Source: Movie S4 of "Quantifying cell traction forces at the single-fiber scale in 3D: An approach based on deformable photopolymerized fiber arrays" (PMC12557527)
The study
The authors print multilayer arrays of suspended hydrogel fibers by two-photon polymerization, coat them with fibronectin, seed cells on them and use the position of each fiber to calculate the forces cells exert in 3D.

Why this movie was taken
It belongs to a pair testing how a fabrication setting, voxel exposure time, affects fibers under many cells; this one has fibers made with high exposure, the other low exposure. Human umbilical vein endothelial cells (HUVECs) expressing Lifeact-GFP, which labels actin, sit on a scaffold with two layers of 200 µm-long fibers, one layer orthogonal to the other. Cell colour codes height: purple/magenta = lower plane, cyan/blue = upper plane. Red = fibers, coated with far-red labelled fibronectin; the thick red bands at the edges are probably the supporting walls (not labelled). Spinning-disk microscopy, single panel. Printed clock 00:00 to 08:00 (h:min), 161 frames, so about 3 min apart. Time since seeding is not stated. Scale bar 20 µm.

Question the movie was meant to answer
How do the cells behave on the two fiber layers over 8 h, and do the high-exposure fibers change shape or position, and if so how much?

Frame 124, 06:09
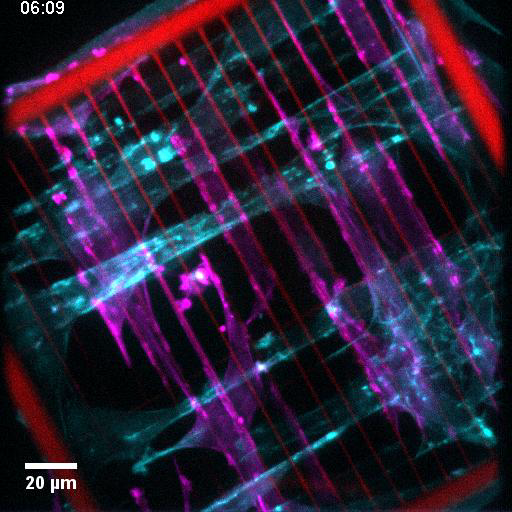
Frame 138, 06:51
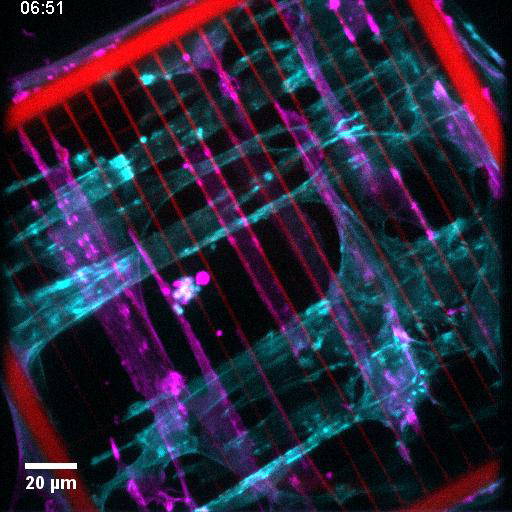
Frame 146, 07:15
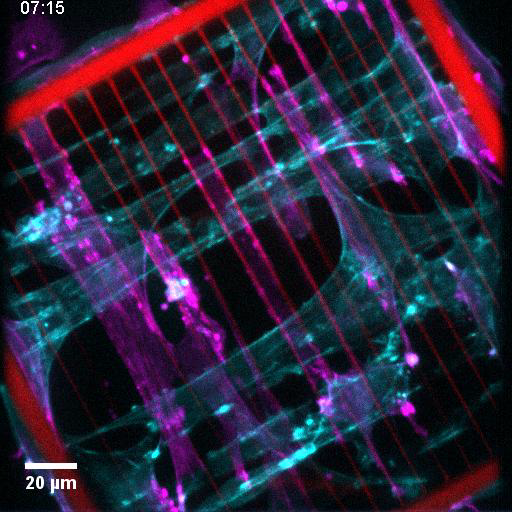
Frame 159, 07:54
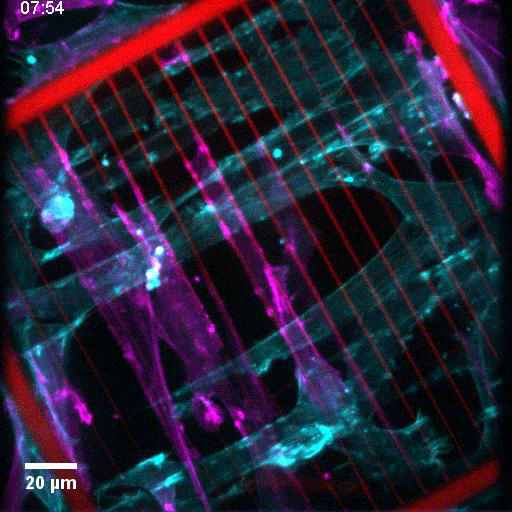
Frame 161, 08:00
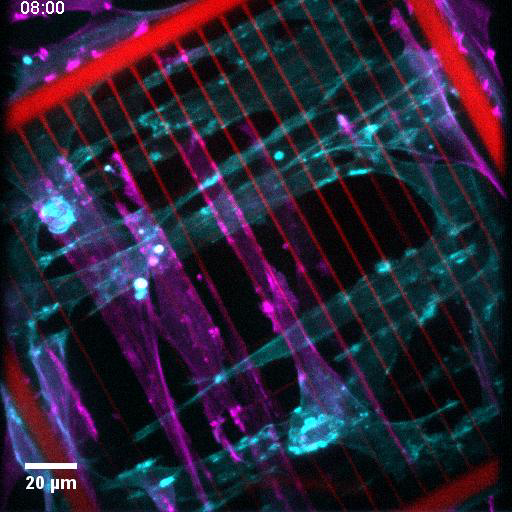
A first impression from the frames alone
A bent fiber springs back before the web it braced recoils: ordered failure of a two-layer tension structure. Seen in frames and earlier measurements: the lower fiber is about 3.5 µm out of line through 07:39 and within 0.3 µm of its start by 07:42. The web's smooth, inward-curved F-actin edge is nearly stationary until 07:42 and jumps back about 25 µm only by 07:51, while a thin cell tether is still present in between. Inference: the fiber adhesion failed first and the loss of that brace destabilised a web held under actomyosin tension. A delay of one or more frames also suggests that the thin tether or cytoskeletal viscosity carried the load for minutes. It is one event at 3 min sampling, and two independent failures remain possible.

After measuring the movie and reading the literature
Stretched cell lets go; fiber springs straight
A blood-vessel cell web slowly pulled one thin fiber about 6.6 µm sideways and then lost it; the fiber sprang straight and the web's edge began to snap back within the same frame interval, so the claimed delay (fiber first, web minutes later) is not there.

The test that the claim needs came out against it. In the one event described, the fiber does not move before the web; in three release events examined, none shows a fiber-first delay.

Late in the recording, HUVECs on a two-layer fiber array form a large upper web with a smooth, inward-curved edge. A purple leg links it to a lower fiber. The first reader had the fiber straight at 07:42 and the web following by 07:51.

The snap-back is real. The fiber is dragged sideways from 1.95 µm at 07:00 to 6.65 µm at 07:42 and is within 0.3 µm of rest at 07:45 along its length. Walls and a neighbouring fiber hardly moved. But 07:42 is the moment of greatest bend, not of release. The edge was creeping with the fiber by at most about 1 µm per frame; between 07:42 and 07:45 it jumped 9.6 µm and the leg vanished. More retraction followed, including 9.2 µm by 07:57, which has no matching release of a tracked fiber. That late step is the true part of the 'delayed recoil', but its link to the fiber is untested.

The fiber bent toward the web, so the leg acted as an anchor in tension, not a brace. A broken tension link lets both sides recoil together. What broke is inferred; there is no adhesion marker, active retraction is not excluded, and order within one interval cannot be seen.

Other events are mixed. At S4 frame 25 a cell branch disappears in the same frame as its fiber returns. At S3 frame 145 the cell edge had begun moving a frame earlier, and the fibers cross, so it does not support strict simultaneity. So same-interval onset holds in 2 of 3. S2 is too coarse.

One caution on time: the panels of Fig. 1F labelled +2, +4 and +6 h match frames stamped about 01:21, 02:42 and 04:10. The interval may be nearer 4.4 than 3 min. Order in frames is unaffected, and the event lies after all panels.

The source does not report the event. Wang et al. described fiber stretching, adhesion failure and simultaneous recoil of matrix and cell (PMC6414652). What might be new is that a second fiber's bend doubles to 0.76 µm as the first is lost and is released one frame later, but its rise started earlier and it is a single case. Overall: real event, misdated, ordinary explanation.

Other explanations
1. Fiber first, web held for at least one frame: contradicted; maximum bend in the last frame before the edge's first jump. Under 3% for the first recoil.
2. A delayed LARGER web collapse after fiber loss: partly true as description (a 9.2 µm step three frames later, after the first 9.6 µm step); whether it is caused by the fiber loss is untested (about 15%).
3. Order by seconds within one interval: cannot tell.
4. Active edge retraction rather than passive rupture: not excluded (about 25%, overlapping with the main explanation).
5. Independent failures: unlikely (about 5%), since bridge, fiber and edge change together; only one event, so no statistics.
6. Leg as a compressive brace: against it, the fiber bends toward the web, as under a pulling anchor.
7. Drift, focus or display artefact: rejected for S4. S3 frames 95 and 117 do show focus/brightness jumps and were excluded.
8. Clock: the figure implies a longer frame interval than the printed clock (see source paper), so minutes are uncertain; the order in frames is unaffected.

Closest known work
PMC6414652 (Wang et al. 2019, Nat Commun; opened, passages by keyword) is nearest: contractile cells stretch suspended synthetic fibers until trailing-edge adhesions fail, with sudden matrix recoil 'simultaneous with' cell translocation and actin- and paxillin-rich remnants left behind; it also cites Chen's elastic tail recoil on rigid glass. Same: slow loading, sudden failure, fiber and cell recoil together. Differs: fibroblasts in electrospun matrices, not a HUVEC web on a two-layer printed array pulling one fiber sideways. Left as new: only the geometry and the possible hand-over of load to the next fiber.
PMC12557527 (source, opened): no report of the event.
PMC8391736 (not opened, abstract only): actin arcs on structured substrates.
PMC4559901 (not opened, abstract only): retraction of cut stress fibers.

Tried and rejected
Lag of a frame or more between fiber and edge: none in this event. Clock/frame mismatch as the cause of the '07:42' date: the printed clock agrees with frame numbers. Drift and splicing: none. Automatic step detectors on all fibers recover the frame 25 and 156 events in most bands but give many false hits from cell overlay and crossing fibers, so they were not used to count release events; three multi-band events were examined, not a complete census. S4 frame 71 and S3 frame 154 were looked at and not counted, as no clear isolated release could be resolved. My first reading that S3 frame 145 was same-frame was by eye and is withdrawn after measurement.

